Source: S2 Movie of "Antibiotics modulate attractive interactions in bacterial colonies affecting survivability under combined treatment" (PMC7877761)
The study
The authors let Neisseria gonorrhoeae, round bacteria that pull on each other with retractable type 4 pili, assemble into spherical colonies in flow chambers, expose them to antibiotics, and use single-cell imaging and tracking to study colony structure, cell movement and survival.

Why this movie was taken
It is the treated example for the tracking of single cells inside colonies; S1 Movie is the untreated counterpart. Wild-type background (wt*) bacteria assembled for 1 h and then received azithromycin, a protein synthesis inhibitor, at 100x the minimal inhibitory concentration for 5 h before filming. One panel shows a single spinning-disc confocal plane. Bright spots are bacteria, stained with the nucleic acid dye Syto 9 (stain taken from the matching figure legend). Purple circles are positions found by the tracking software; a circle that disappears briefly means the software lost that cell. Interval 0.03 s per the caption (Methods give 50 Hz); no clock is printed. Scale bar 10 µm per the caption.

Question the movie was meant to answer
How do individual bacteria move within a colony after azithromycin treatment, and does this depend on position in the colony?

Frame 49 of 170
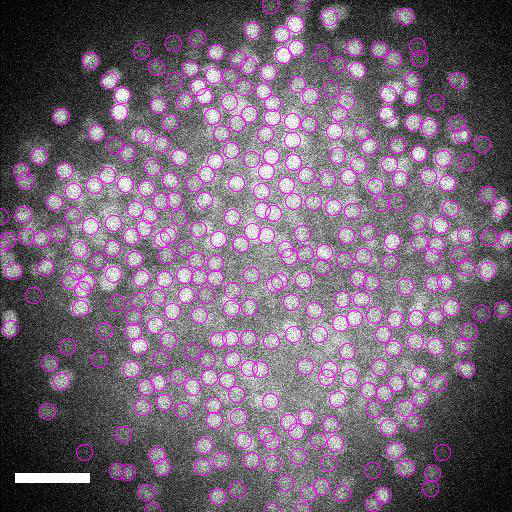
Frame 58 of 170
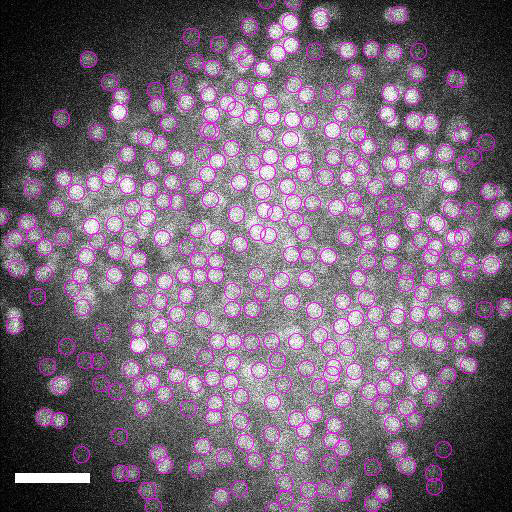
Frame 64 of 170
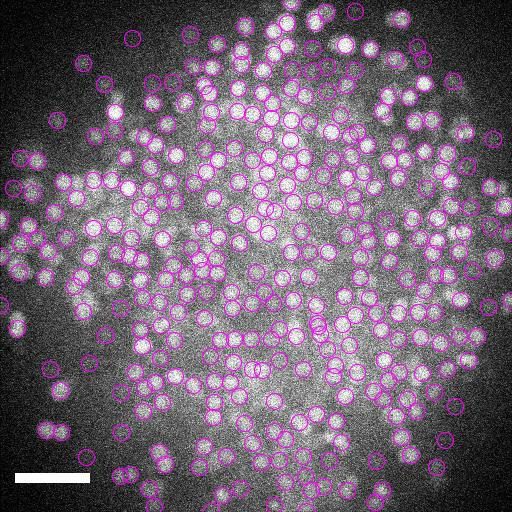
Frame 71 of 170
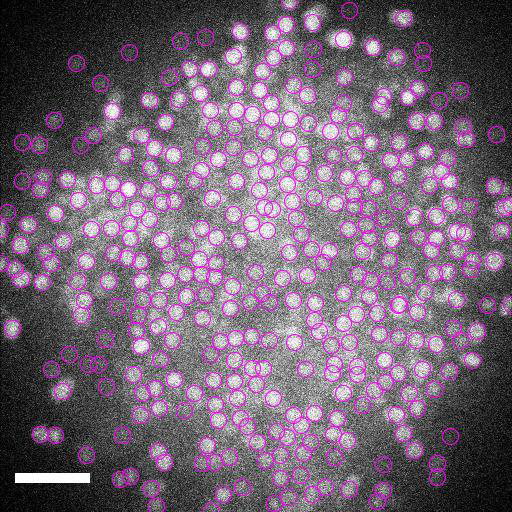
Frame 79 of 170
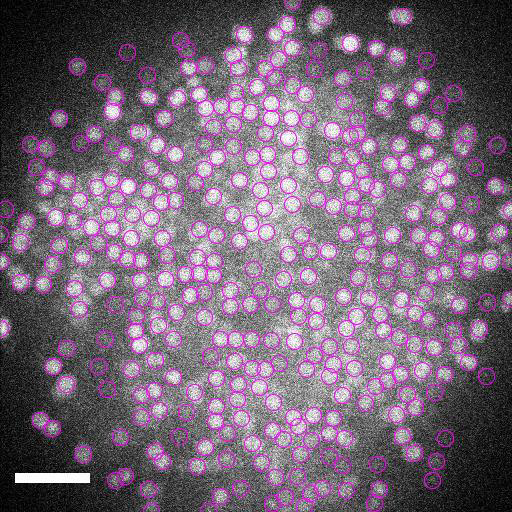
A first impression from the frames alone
The two ends of the left rim go in and out of focus partly in antiphase, as if the colony rocks out of plane. In the frames, the upper-left cocci are sharp until about frame 54, fade together by frames 58-73 while holding their positions, and return together by frames 78-83. The lower-left pair is absent or faint until about frame 49, sharp around frames 58-92, then faint around frames 97-127 while the upper-left cells are bright again. Earlier notes treated these as separate local tilts. Inference: one lower-order motion, a seesaw of the left side or the whole colony about an axis in the plane, could explain many of them, and it overlaps in time with the in-plane twist of frames 49-71. A softened but still linked body rocking in three dimensions would also mean that planar tracks mix collective tilt with cell mobility. Both ends are sharp around frames 78-92, so the antiphase is only partial, and independent swings remain possible.

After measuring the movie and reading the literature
A small rim patch swings; colony doesn't rock
In one azithromycin-treated gonococcal colony, five of six neighbouring cells at the upper-left rim dim and brighten together, as if a small patch left the imaged plane and came back, but only 6 of 174 cells elsewhere do the same, so the colony as a whole does not rock like a seesaw.

Volumetric imaging, a flow-off control and replicate colonies are missing, so the direction of motion, its driver and any drug effect are untested. What can be tested is whether the colony rocks, and that came out against the first reader.

The fading is real. In the upper-left rim area, five of six cocci lose about two thirds or more of their contrast around frames 64-73 and recover by about frame 83. Four scored together share nearly one time course (r 0.84-0.99). A neighbouring chain cell stays sharp, so stage focus is unlikely; recovery rules out bleaching. The cells are not quite still: they step left and down, and three return part of the way. The simplest reading is a small patch leaving the confocal section and returning within about 1 s.

The lower-left pair is dim around frames 30-49, sharp around 54-83 and dim later. The antiphase is weak: only one of the two cells passes a shift test, and only in the chosen window. Another cell nearby dips when the upper-left cells do, which a simple seesaw does not predict.

A rocking body should also defocus cells far from its axis. Outside the patch, only 6 of 174 cells dip and recover, counting cells whose tracks end. Synthetic tilts of 0.5 um per 200 px about four axes produce 11-28 dips among 143 tracked cells outside the patch, and the tilt needed for this fading produces more; the real count is 2. A tilt near one degree would escape, and at a looser threshold 12 of 174 cells dip. A weak shared focus signal exceeds null in both movies, and mean contrast falls about 6% in the same window, but the loadings form no plane.

The colony also turns in its plane by about 1.2 degrees over frames 49-67. This explains roughly half of the patch's sideways step, but the turn mostly remains while the patch returns.

The untreated movie has no group of three co-dipping cells; with one colony per condition this says nothing firm about azithromycin. Other rim cells show only weak neighbour correlation, so patch motion is not shown to be general.

The paper reports greater edge motility and subtracts planar translation and rotation; its motility figures and the tables opened show no tilt or group swing. The nearest work opened describes a motile surface layer and warns about colony rotation. One swinging rim patch is an ordinary instance of that layer; pilus pulling as its cause is inferred, and flow is not excluded.

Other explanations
1. Whole-colony seesaw large enough for the event: about 4%. Predicts 25 or more dips outside the patch; seen 2 of 143. A tilt near 1 degree remains possible but cannot cause this fading.
2. Left-side-only seesaw with a hinge: about 9%. For: negative r with the pair. Against: (50,371) dips with the upper-left cells; rim-left cell (39,156) r=0.37 (p 0.58); few slow swings; only 1 of 2 pair cells passes the shift test, in the chosen window only.
3. Focus drift: under 3%. Chain cell 3 beside the patch stays sharp; median contrast changes 42.7 to 40.8.
4. Bleaching, tracking or display artefact: under 3%. Recovery, visible in raw frames, no frame jump; track loss is not raised in this window (16 of 180, against 15 of 167, 17 of 169, 14 of 167 in other windows).
5. In-plane turn carrying the rim through the plane, as a contributor: about 20%. Whole-colony fit 1.2 degrees counter-clockwise f49-67, -0.4 degrees f67-85: overlaps the fade but mostly stays, whereas the patch returns.
6. Flow pushing a protruding patch, as the driver: about 30%, not separable from pili.

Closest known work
Nearest, opened in passages: PMC6224386: gonococcal microcolonies have a motile surface layer over a nearly immobile core, and colony translation and rotation strongly affect measured displacements, avoided there with relative pair displacements. Same: mobile rim and the tracking caution. Differs: untreated, sparse labelling, no grouped focus swing in passages read. 
PMC7877761 (opened in passages and figures): same movie; single-cell D only.
PMC8132470 (passages): model; boundary cells hold fewer, more fluctuating pili.
PMC9847958 (passages): collective membrane potential, not motion.
PMC6400827 not in the open collection; a search for the meningococcal aggregate fluidisation paper did not return it.
Left as new: one event in which five neighbouring rim cells leave the plane together and return.

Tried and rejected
Plane fit to focus components: none (R2 0.03 or less). Pair correlation with distance: no long-range excess in S2; S1 shows a short-range excess confounded by bleaching, and its bins beyond 120 px failed (NaN). Other windows in S2: 5-6 dips near shift +50 but clusters of at most 2. Survivor bias: tested by forced reading and lost-track counts; did not change the result. Dependence on tilt axis and axial blur: tested, four axes and two sigmas. Defocus widening: none. Not possible here: volumetric imaging, flow stopped, more colonies.

